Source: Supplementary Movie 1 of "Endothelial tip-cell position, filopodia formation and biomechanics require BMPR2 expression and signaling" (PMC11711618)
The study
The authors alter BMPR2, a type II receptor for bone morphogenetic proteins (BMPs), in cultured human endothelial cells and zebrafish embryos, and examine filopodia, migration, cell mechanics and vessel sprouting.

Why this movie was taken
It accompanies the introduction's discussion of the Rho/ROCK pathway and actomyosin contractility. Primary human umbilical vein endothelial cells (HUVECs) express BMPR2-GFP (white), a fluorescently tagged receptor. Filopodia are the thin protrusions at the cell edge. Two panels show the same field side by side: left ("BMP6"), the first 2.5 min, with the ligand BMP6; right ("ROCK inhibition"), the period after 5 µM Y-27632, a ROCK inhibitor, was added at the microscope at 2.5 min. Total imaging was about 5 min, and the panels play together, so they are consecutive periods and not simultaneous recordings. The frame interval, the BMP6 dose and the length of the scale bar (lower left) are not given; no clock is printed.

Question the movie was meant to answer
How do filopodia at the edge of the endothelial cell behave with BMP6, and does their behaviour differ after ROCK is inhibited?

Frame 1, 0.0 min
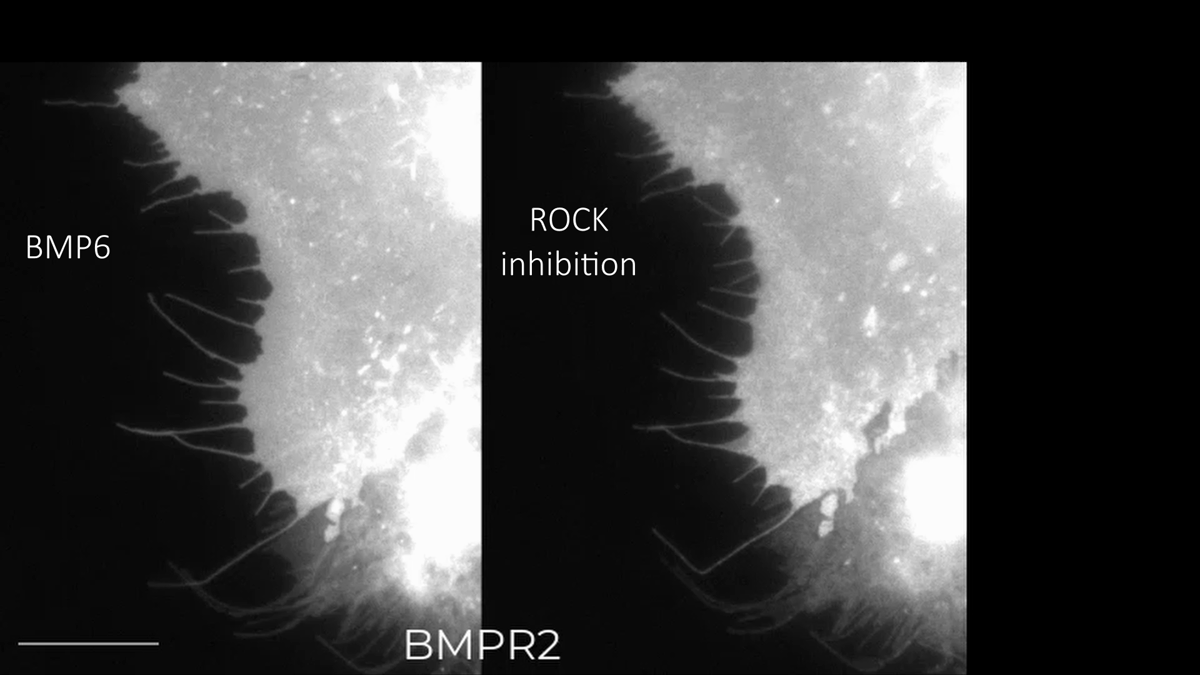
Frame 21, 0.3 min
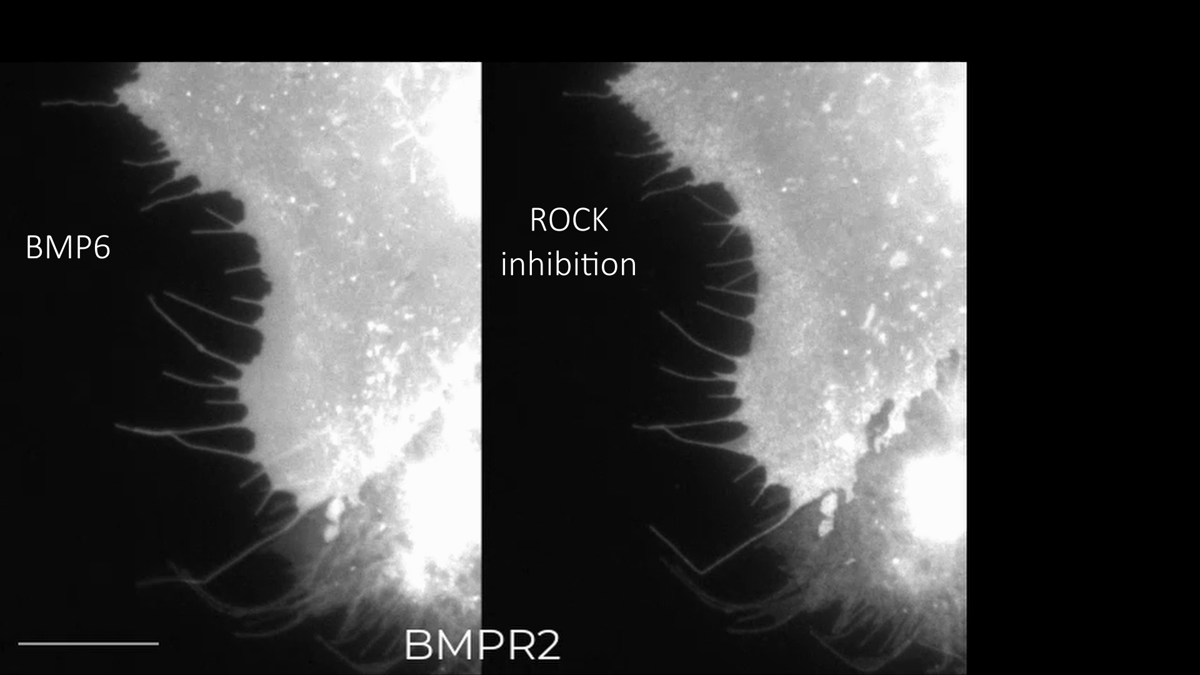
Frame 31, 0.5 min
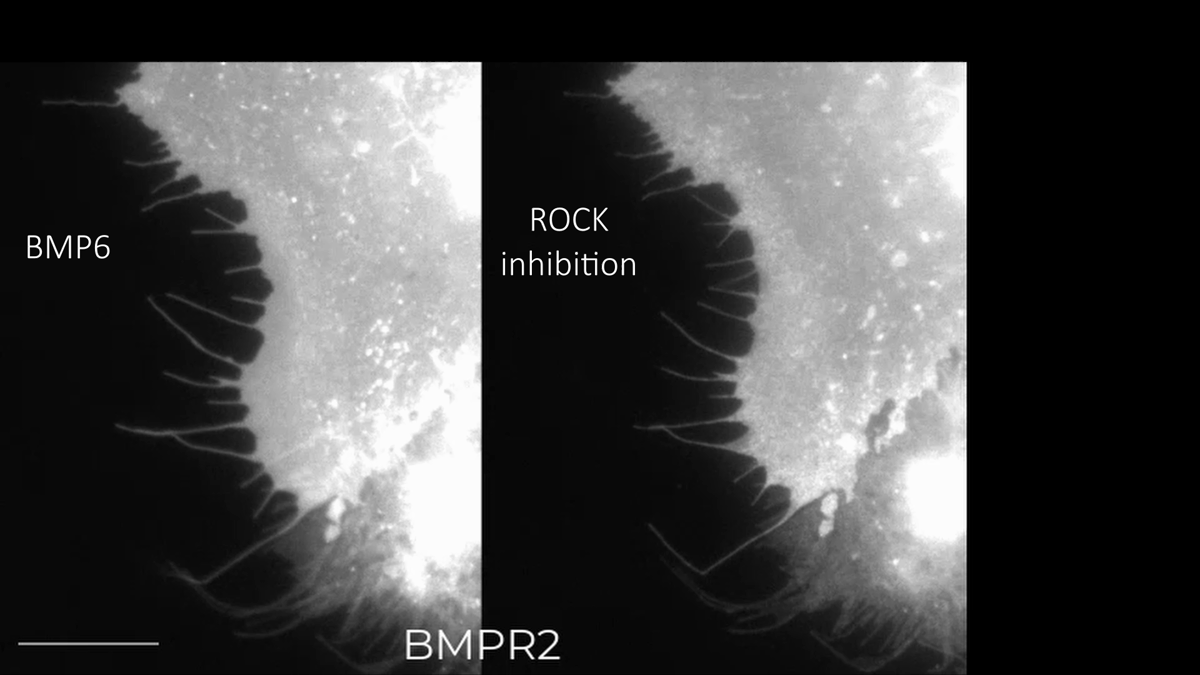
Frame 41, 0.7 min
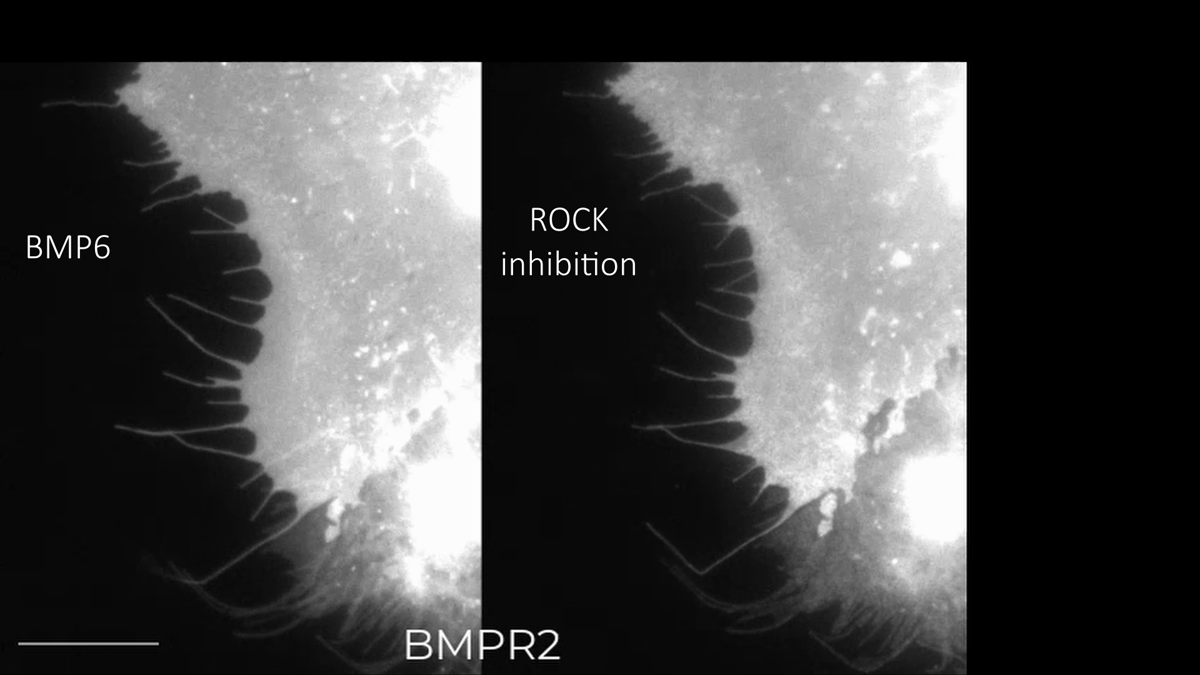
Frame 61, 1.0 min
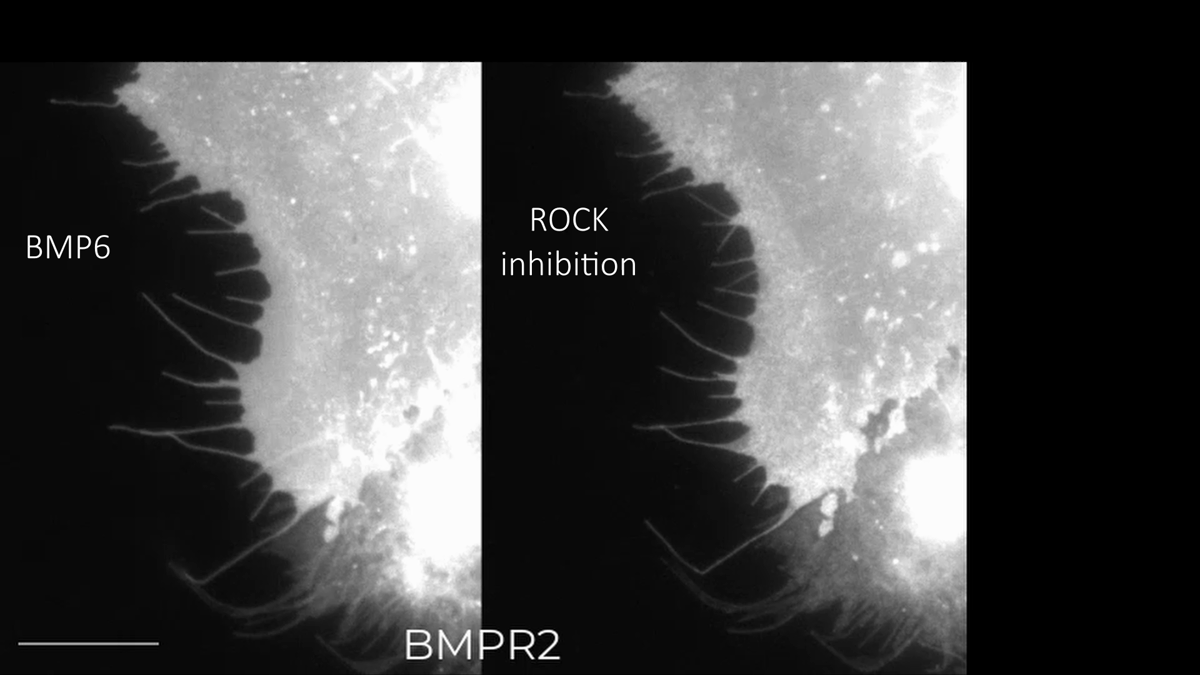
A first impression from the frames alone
The largest shortening falls at the unrecorded join and affects only some filopodia. Frames: the kinked arm, the long mid-edge filopodium, the forked one and a short upper one are all clearly shorter at the start of the Y-27632 period, while others keep their length and bases. Neither period contains an equally large, widespread loss. Inference: there may have been a selective fast collapse. The affected long filopodia include free, swinging or still growing ones, so unattached tips may be most vulnerable to drug action, flow at addition or time passing unseen. The second panel also looks dimmer, so faint or defocused tips could be under-read. If real, this join holds the main response and the side-by-side display hides it.

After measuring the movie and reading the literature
Filopodia shorten at the cut between panels
In one cell, 4 of 11 reliably measured thin cell-edge protrusions are already much shorter when the drug panel begins, but two new protrusions also appear at that cut, so it probably hides unshown time rather than an instant collapse, and the cause cannot be told.

The decisive tests, timestamps and a vehicle addition, cannot be run, and there is only one cell and one join. What follows says what changed at the cut, not what caused it.

The cell edge does differ across the cut. The file contains about sixteen distinct image pairs, each held for ten frames, so a step is probably about 10 s. Landmarks show equal scale. Of fourteen filopodia traced, eleven can be read across the join, and four of those lost 21-41 px, against a scale bar of 140 px of unstated length; seven changed by 8 px or less. The missing tips are not merely dim. The kinked arm, one of the first reader's examples, is uncertain because it swings out of focus.

Is the join exceptional? Over one to three steps, none of eleven lost as much in either period. Over longer BMP6 windows two did, and four versus two of eleven is not a statistical difference. The summed movement at the join, 142 px, equals about the whole BMP6 period, 128 px. But it is one-sided: a net loss of about 124 px, where no window inside either period lost more than 10. Elapsed time can explain the amount, not the direction.

Two filopodia, already 25 and 27 px long, stand in the first drug state and in none of sixteen BMP6 states. At the fastest growth traced they need about 50-60 s. I therefore infer, at about 70%, that roughly a minute or more is unshown. Weaker clocks agree only partly: the overlap gap looks larger, but its jump vanishes at one threshold, and texture cannot date the gap. A drug that speeds protrusion would shorten all estimates.

The idea that free or growing tips are vulnerable is not established: of six that grew under BMP6, three shortened and three did not. Work in HeLa cells found that Y-27632 makes tips detach and slows growth and retraction, while unattached filopodia seemed unaffected; in fibroblasts it provokes protrusion.

The paper's legend already reports stalling and partial retraction of some filopodia. My traces add that the larger losses precede the right panel's first frame; within it no filopodium of eleven lost 15 px and one regrew. Cumulative movement is lower there (43 versus 128 px), yet per-step movement is not lower overall, so 'stalling' is only partly borne out. Other movies opened do not test this, and Figs 1, 2 and 4 do not show it. Drug, liquid addition and elapsed time remain unseparated.

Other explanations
Timing. 1. Drug collapse within one step, no missing time: about 12%. For: net loss confined to the join; HeLa tips detach shortly after Y-27632. Against: two newborns of 25-27 px would have to form in about 10 s.
Cause (separate question, overlapping the timing). 2. Y-27632 itself, over an unshown interval: about 50%. For: one-sided loss; no further 15 px loss in 0 of 11 and less cumulative movement afterwards (43 versus 128 px over 15 steps). Against: no vehicle; per-step movement did not fall overall (median 1.13 before, 1.21 px after; lower in 7 of 11), so a general freeze is not shown.
3. Liquid addition: about 25%. For: swinging tips of the long and kinked ones come back straighter; framing differs. Against: does not by itself explain lower cumulative movement later. Untested.
4. Ordinary BMP6 dynamics continued through the gap: about 10% as sufficient cause. For: amount of movement matches; neighbour already retracting; 4/11 versus 2/11 is p = 0.64. Against: the sign; BMP6 net over 15 steps was +27 px, join -124.
5. Dimness or defocus: under 5% for the four; plausible for part of the kinked arm.
6. Free or growing tips are most vulnerable: not established. Of 6 filopodia that grew under BMP6, 3 shortened (long, fork, upper) and 3 did not (y150, y207, y235); the fourth loser was retracting. Attachment is not visible.

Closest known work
Nearest: PMC6689027 (passages opened). In HeLa-JW cells with myosin-X filopodia, Y-27632 (30 µM in a quoted test) made tips detach from a pulled fibronectin bead shortly after addition and reduced both elongation and retraction rates on the substrate; unattached upper-surface filopodia were apparently unaffected. Same: acute Y-27632 and weaker tip anchorage. Different: HeLa, laser trap, dose. It argues against free tips being the most drug-sensitive, and its slower retraction does not predict a burst of retraction. 
PMC4766498 (passages opened): pulsed Y-27632 induces edge protrusion in REF52 fibroblasts, imaged every 2 min; so new protrusions could be drug-induced. No filopodium-by-filopodium data. 
Left as new: only a caution about this movie, that the larger losses and two births sit in the cut.

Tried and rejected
Magnification difference. Dimness for four losers. Panels in the wrong order: not favoured (top-left runs 69->50->45->44 px; coarse texture L15-R0 0.45, L0-R15 0.33). Global phase correlation for registration: unreliable. 30% ridge threshold: dropped y97 segments. Dating the gap by texture or by hole area alone: not robust. Automatic kinked-arm trace: fails out of focus. Birth 2 length after R0: merges with a neighbour, so not used as a growth rate. General stalling by per-step movement: not found.

